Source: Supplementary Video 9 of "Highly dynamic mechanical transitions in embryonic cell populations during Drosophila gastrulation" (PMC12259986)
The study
The authors use line-scan Brillouin microscopy, coupled to a light-sheet fluorescence microscope, to map material properties of cells in living Drosophila embryos during gastrulation. The Brillouin shift (GHz) is used as a proxy for the longitudinal modulus, a measure of stiffness probed at very high frequency.

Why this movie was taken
To look at a tissue folding event on the dorsal side, dorsal fold formation, which is described as myosin-independent, for comparison with ventral furrow formation. It shows a mid-sagittal view of dorsal ectoderm cells, anterior left and posterior right. No drug treatment is mentioned. Top panel: Gap43-mCherry, labelling cell membranes, in inverted grayscale (dark is more signal). Bottom panel: Brillouin shift map of the same view, colour scale 5.00 GHz (black/purple) to 5.24 GHz (bright yellow). The printed clock runs from about -20.8 to 36.2 min; in the matching figure, zero is the end of cellularisation. 31 frames, about 1.9 min apart. The blue scale bar is probably 50 µm (not confirmed for this movie).

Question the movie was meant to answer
Does the Brillouin shift of the dorsal tissue change over this period, and if so where and when relative to changes in tissue shape?

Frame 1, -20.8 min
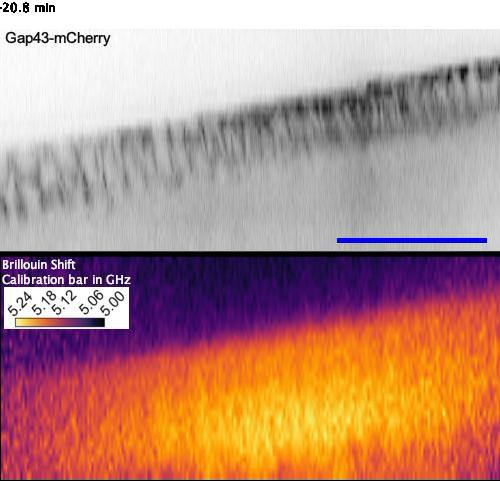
This is the dorsal side of a Drosophila embryo that is still turning from a syncytium into an epithelium. During cellularisation, membrane furrows grow inward between the cortical nuclei, guided by microtubules and fed by vesicle delivery, and enclose each nucleus in a tall columnar cell above the yolk. In other work, dorsal folds then begin when a few cells shift their adherens junctions basally and shorten, without a change in myosin activity (PMC8675927). This does not require the apical myosin contraction that drives the ventral furrow, so the movie can test whether a mechanical change accompanies folding without that engine. The Brillouin shift serves as a proxy for longitudinal modulus, though water content and refractive index also affect it.

About 21 minutes before cellularisation ends, Gap43-mCherry already marks closely spaced, partly slanted lateral membranes reaching about 20 µm inward, if the scale bar is 50 µm. The dorsal surface is smooth with no cleft; one step of about 1 µm lies at a shading band that stays fixed in the view and is barely matched in the Brillouin contour, so it may not be anatomy. The Brillouin shift rises from the surrounding fluid into the cell layer, but peaks deeper, beneath the visible membrane tips. That is probably the basal cytoplasm that the cells are about to enclose rather than yolk, because in the authors' cross-section of another dorsal embryo the shift also peaks basally and then drops in the yolk. It falls off anteriorly, and no focal high-shift patch within the cell layer marks a future fold. This is the baseline.

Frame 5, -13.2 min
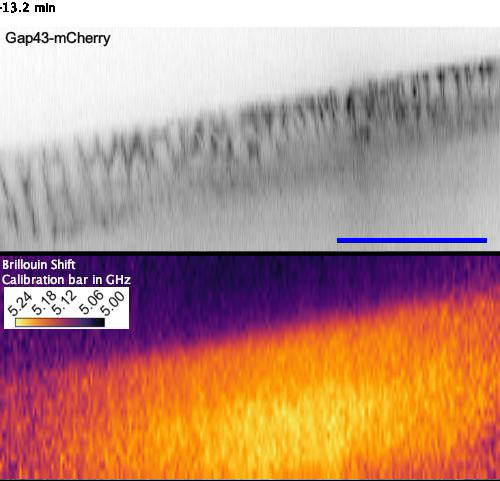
Cellularisation is still closing off the cells: the lateral membranes lengthen while the future dorsal epithelium stays unfolded. The Gap43-mCherry-marked front deepens by about 9–11 µm anteriorly and centrally in under 8 minutes, if the bar is 50 µm, leaving a faint basal band well below the sharpest membranes; posteriorly it gains only about 4 µm. Such speed would fit the late, fast phase of cellularisation, when vesicle delivery and unfolding of apical surface reserves supply membrane.

Near the initial step, Gap43 gathers into a compact subapical focus, strongest around −15 min, then fades. It may be locally crowded or folded membrane, but it sits beside the fixed shading band and leaves no lasting cleft, so it cannot be called a fold initiation site.

The high-shift zone stays basal, and the advancing membrane band now appears to reach its upper part. The cells are therefore probably enclosing this high-shift basal cytoplasm as they lengthen. Nothing in it singles out future folding cells.

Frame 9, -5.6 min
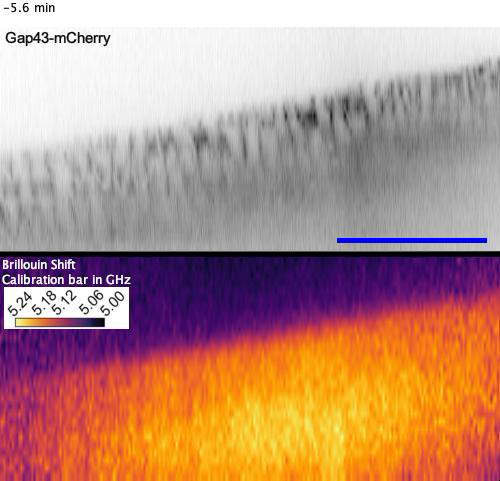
The dorsal cells are still lengthening and have not begun to fold. Cellularisation appears to be nearing its end. Posteriorly, where the cells had lagged, the lower edge of the diffuse Gap43-mCherry band moves inward by only about 3 µm, if the bar is 50 µm, so these cells have not caught up. Centrally and anteriorly the front also sits deeper but blurs, so its final position and the basal closure of the cells cannot be read.

By the end, Gap43 concentrates in several subapical clusters in the central region, while the surface above them stays nearly smooth. These could be crowded lateral membranes near the forming junctions, or early junction lowering in prospective fold cells. A similar focus had come and gone around −15 min, and junctions are not labelled, so this remains a guess.

The high-shift zone stays basal, and its small changes are no larger than those between neighbouring time points. Lengthening therefore proceeds without a clear local rise in Brillouin shift beneath the clusters.

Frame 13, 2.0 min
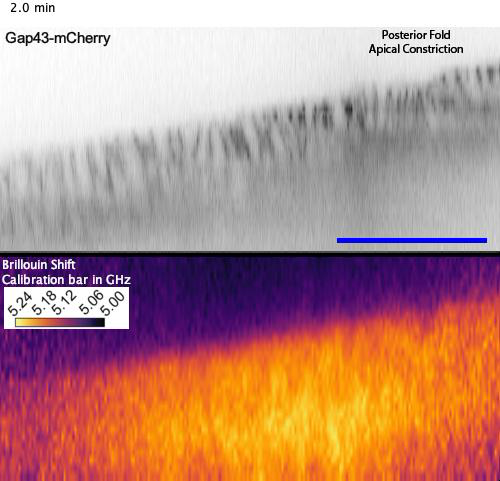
Cellularisation is giving way to the first dorsal fold. Around the clock's zero, cells in the posterior part of the view begin to lower their apices. A slight step there at 0.1 min becomes, by 2.0 min, a shallow notch about 3 µm deep, if the bar is 50 µm. The authors mark this site as posterior fold apical constriction, though single apices are too blurred to measure their narrowing here. In other work, fold-initiating cells lower their junctions and shorten, and microtubule-based forces are thought to drive the shape change (PMC8675927). Either would fit, but neither is labelled.

The Gap43 clusters that came and went centrally lay some 25 µm anterior to the notch, which weakens my guess that they marked cells of this fold.

The Brillouin map dips along the same contour, probably because fluid fills the notch. No local rise in shift appears beneath it. The high-shift zone stays basal, but in the central tissue anterior to the notch it is now weakening, from about 5.21 to 5.19 GHz since −5.6 min. So the first measurable Brillouin change alongside folding is a small loss in neighbouring tissue, not stiffening at the fold; basal cytoplasm being redistributed, or yolk coming closer, could explain it.

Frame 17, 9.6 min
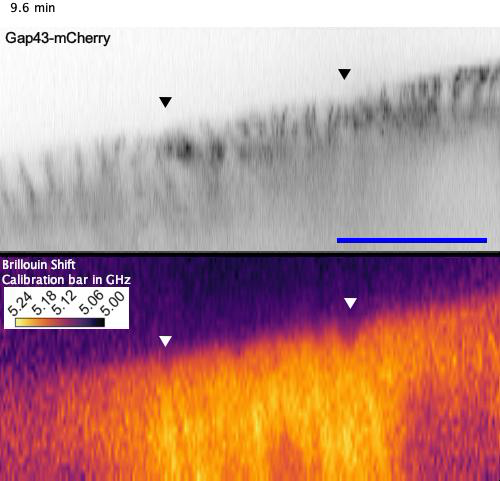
Two dorsal folds are now invaginating, the posterior one leading. The authors mark posterior invagination at 3.9 min and anterior constriction at that same time, followed by anterior invagination at 5.8 min. By 9.6 min the posterior cleft is roughly 4 µm deep, if the bar is 50 µm, and has travelled about 28 µm anteriorly. The anterior dip remains slight, but Gap43-mCherry is concentrated subapically just behind it, where membranes are probably crowded as apices descend. A third, unlabelled dip of 2–3 µm holds its place between the folds from 3.9 min; it could be minor buckling.

The folds draw closer by roughly 12 µm late in the interval, because the posterior one moves anteriorly and the anterior one drifts posteriorly. Germband extension, which in other work pushes dorsal tissue anteriorly, could carry the posterior fold forward; the opposing drift suggests that the cells between are also losing surface area.

The Brillouin map is also reorganising: deep shift falls between the folds and, more strongly, behind the posterior one, leaving high-shift columns below both folds. The anterior column rises slightly, by about 0.01 GHz from 2.0 min, but the posterior one is no higher than that place read before folding. The pattern therefore looks mostly like fold cells reaching deeper than their neighbours, with lower-shift yolk approaching where the epithelium is shallower, rather than strong stiffening.

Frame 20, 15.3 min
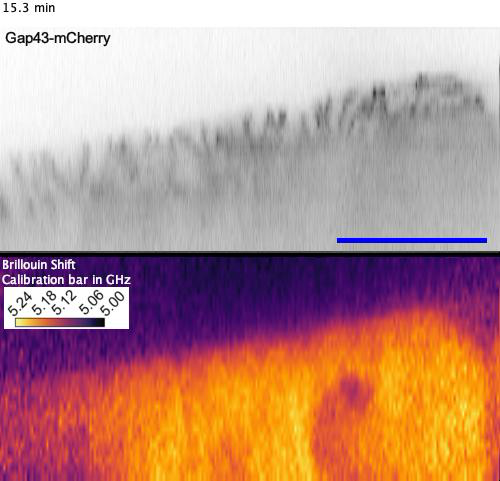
Germband extension, together with the posterior midgut invagination that pulls on it in other work (PMC4636290), is probably now driving posterior tissue forward over the dorsal side, carrying the posterior fold with it. The fold's high-shift column travels about 16–18 µm anteriorly in under 6 minutes, if the bar is 50 µm, while the anterior fold barely moves. The cells between are squeezed as the two columns approach to roughly 40 µm apart. At 11.5 min the posterior column narrows directly under its notch, then keeps pace with the fold, which ties it to folding cells. It stands out mainly because its surroundings have fallen; its own shift stays near 5.205 GHz.

The surface notch fades by 15.3 min, perhaps because its lips close or the fold leaves the focal plane; the anterior dip and its Gap43 focus are also slight.

Posteriorly, a rounded epithelial shoulder enters with a cleft behind it, probably the anterior lip of the posterior midgut invagination. The Brillouin shift rises within it. A low-shift region between the fold column and the shoulder, broadest at 11.5 min, narrows as the shoulder advances. It lies about 20 µm below the surface and opens downward, and Gap43 shows no clear membranes in it, so it is most likely yolk beneath the epithelium, though trapped fluid is possible.

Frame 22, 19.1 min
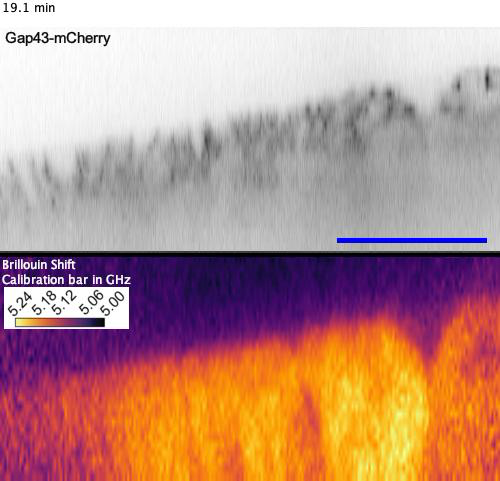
The posterior midgut cells are probably invaginating while germband extension carries their pocket over the dorsal side. The cleft moves about 20 µm anteriorly in under 4 minutes, if the bar is 50 µm, and once fully in view is a V roughly 15 µm deep. The shoulder ahead of it is probably being compressed and its posterior flank drawn into the cleft. The rounded tissue now entering behind the cleft carries Gap43 foci; it could be the opposite lip or pole cells riding in the midgut primordium, but neither is labelled.

The Brillouin shift is high inside the shoulder and rises further at depth along the cleft wall, while tissue across the cleft stays about 0.035 GHz lower. In other work, cells engaged in posterior midgut invagination also show a raised shift (PMC10172129). Crowding, reduced water content or cytoskeletal stiffening could all contribute.

Meanwhile the posterior fold column dims and loses definition, while the anterior one changes little. The low-shift pocket narrows to a slanted slit. A small notch returns at the surface just where the posterior fold was last heading, so it is most likely that fold; its column now lies roughly 5–12 µm ahead of it, so fold and column are no longer exactly aligned. The slit starts some 20 µm below this notch, which fits squeezed yolk better than an open fold lumen.

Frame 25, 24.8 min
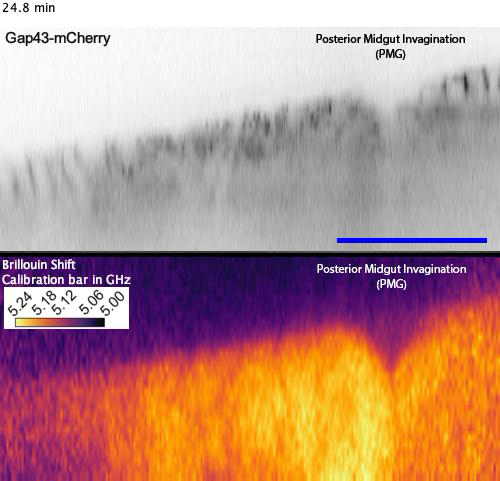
The posterior midgut (PMG) pocket is still moving forward over the dorsal side, probably through germband extension and its own invagination, but more slowly. The authors' label from 21.0 min confirms my reading of the cleft. It advances about 6–7 µm by 21.0 min, then only about 3 µm per time point, if the bar is 50 µm, and its visible depth stays near 15 µm. This suggests the whole pocket is being transported while resistance ahead grows, though a weaker push would look similar.

The tissue ahead is compacting: the low-shift slit shrinks at 21.0 min and is gone by 22.9 min, probably as yolk is squeezed out from beneath, while the shoulder and the posterior fold's former column merge into one high-shift region, strongest along the anterior cleft wall. A weaker high-shift zone farther anterior stays separate, behind a low gap at depth. The posterior fold's notch is last clear at 21.0 min; it may have closed, unfolded or left the plane. At 22.9 min a notch about 3 µm deep returns close to where the anterior fold last lay, so that fold has probably not disappeared.

Across the cleft, a low-shift patch disappears by 22.9 min and the shift rises by about 0.02 GHz. Upright Gap43-mCherry-marked membranes there could belong to pole cells or epithelium.

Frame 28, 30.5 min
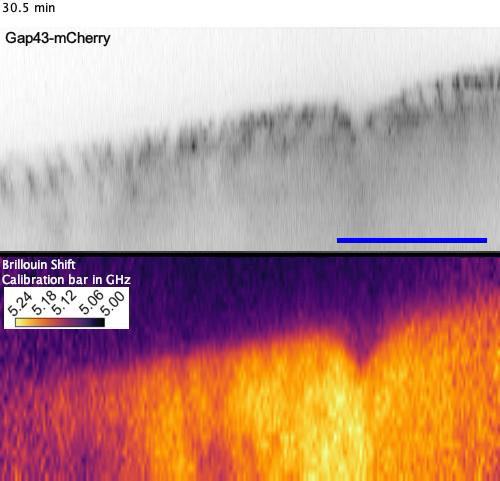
The posterior midgut pocket is probably narrowing at its mouth as it is carried anteriorly. Its cleft advances about 5 µm by 26.7 min, then only 2–3 µm per time point, if the bar is 50 µm, so the push continues but weakens or meets more resistance. The visible cleft stays near 15–16 µm deep at 26.7 min and then shrinks to about 12–13 µm, and its lips draw together. The pocket may be closing over a deeper lumen, becoming shallower, or leaving the focal plane.

Posteriorly, Gap43-mCherry marks a more continuous row of upright membranes approaching the cleft. That favours epithelium over loose pole cells, though no marker settles it.

The highest Brillouin shift stays along the anterior cleft wall and moves with it, suggesting a property of this deformed tissue, though crowding or refractive index could still account for it. The posterior wall is slowly gaining shift too, so the contrast between the walls has narrowed to about 0.02 GHz. The weaker high-shift zone farther anterior hardly moves, and the low-shift gap behind it deepens. Gap43 is pale there below the cells, so yolk has probably come closer under a shallower epithelium. The small anterior notch of the previous interval is no longer clear.

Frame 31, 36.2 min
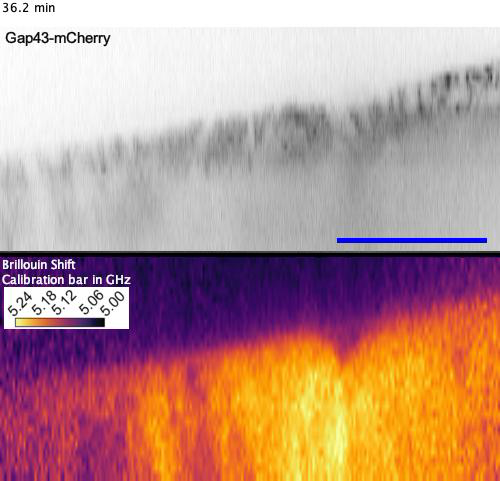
The posterior midgut pocket keeps moving anteriorly while its mouth narrows and its cleft shallows, probably as germband extension continues to push and the lips meet. The cleft advances about 6 µm, no more than 3–4 µm per time point and least in the last, if the bar is 50 µm, and its visible depth falls to roughly 9 µm.

The transported tissue stays epithelial: posteriorly, Gap43-mCherry now outlines a row of upright cells about 13–15 µm tall with a basal limit, further weakening the pole-cell reading. Ahead of the cleft, shoulder membranes gather into a rounded, deeper mass, consistent with compression.

The highest Brillouin shift still travels with the anterior cleft wall, but the posterior wall is now only about 0.01 GHz lower. The anterior high-shift zone, nearly stationary before, moves about 5 µm forward. Behind it the low-shift gap reaches up toward the surface as a narrow streak over the last two time points. It lies close to the anterior fold's last position, so its upper part may be that fold's closed lumen; below, pale Gap43 suggests yolk under thinning cells. No fold membranes are resolved.

Overall, the shift rises clearly only at the midgut cleft. Under the dorsal folds it mainly persists while neighbouring regions fall, and no rise precedes folding, so the pattern could be a consequence of deformation.

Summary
The dorsal epithelium forms by cellularisation and then folds as neighbouring tissue moves. From -20.8 to about 0 min, Gap43-mCherry-marked lateral membranes lengthen beneath a nearly smooth surface, while the highest Brillouin shift stays basal, probably in the basal cytoplasm rather than yolk, which reads lower in the authors' cross-section of another dorsal embryo. The posterior dorsal fold starts as a slight step at 0.1 min, is a shallow notch by 2.0 min and is invaginating from 3.9 min; the anterior fold follows from 5.8 min. In other work, junction lowering and microtubule-based forces drive such folds (PMC8675927); neither is labelled here.

By 9.6–15.3 min, high-shift columns lie beneath both folds, and the posterior fold and its column move anteriorly, probably pushed by germband extension. The posterior midgut invagination enters around 15 min, with its cleft about 15 µm deep by 19.1 min, if the bar is 50 µm. It keeps moving anteriorly while its visible cleft shallows to about 9 µm by 36.2 min. The posterior fold's notch can be followed to 21.0 min; a notch near the anterior fold's position returns at 22.9 min and then fades.

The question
Partly answered: the Brillouin shift changes, but under the dorsal folds mainly by local redistribution. No focal rise precedes the first notch; instead, basal shift in the central tissue falls from about 5.21 to 5.19 GHz between -5.6 and 2.0 min. From 5.8 to 15.3 min, columns stand out beneath the folds because deep regions between and behind them fall. The anterior column rises by about 0.01 GHz after 2.0 min, but the posterior one does not exceed what the same place read before folding. From 19.1 to 36.2 min, the strongest shift, about 0.02 GHz above earlier values there, follows the anterior wall of the posterior midgut cleft, so this late rise should not be credited to the dorsal folds. Other work also found raised shift in midgut-invaginating cells (PMC10172129).

One embryo, about 1.9 min sampling, blurred membranes, lower readings toward the edges of the view and yolk or refractive-index contributions prevent a firm claim that the folding cells stiffen, or that stiffening causes folding.

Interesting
1. The midgut cleft has unequal walls: shift is higher anteriorly from 19.1 to 36.2 min, but the difference shrinks from about 0.04 to 0.01 GHz as the posterior wall rises. The anterior tissue may be compressed earlier, drier or richer in cytoskeleton; position in the view may add to the contrast. Its cause is uncertain. Blocking germband extension, imaging myosin and measuring refractive index and density would separate these.

2. A low-shift region behind the posterior fold, broadest at 11.5 min and about 20 µm below the surface, narrows to a slit and is gone by 22.9 min. It opens downward and shows no clear membranes, so yolk squeezed from beneath the folding epithelium is most likely; trapped fluid is possible. Injected fluid dextran, a yolk marker and volumetric membrane imaging could identify it.

3. A third, unlabelled dip of 2–3 µm stays between the two labelled folds from 3.9 to 9.6 min, while those folds move toward each other. It may be passive buckling of squeezed cells or a minor fold; confidence is moderate that it is real, low on its cause. Faster imaging with E-cadherin and Par-3, with and without germband extension, would test this.

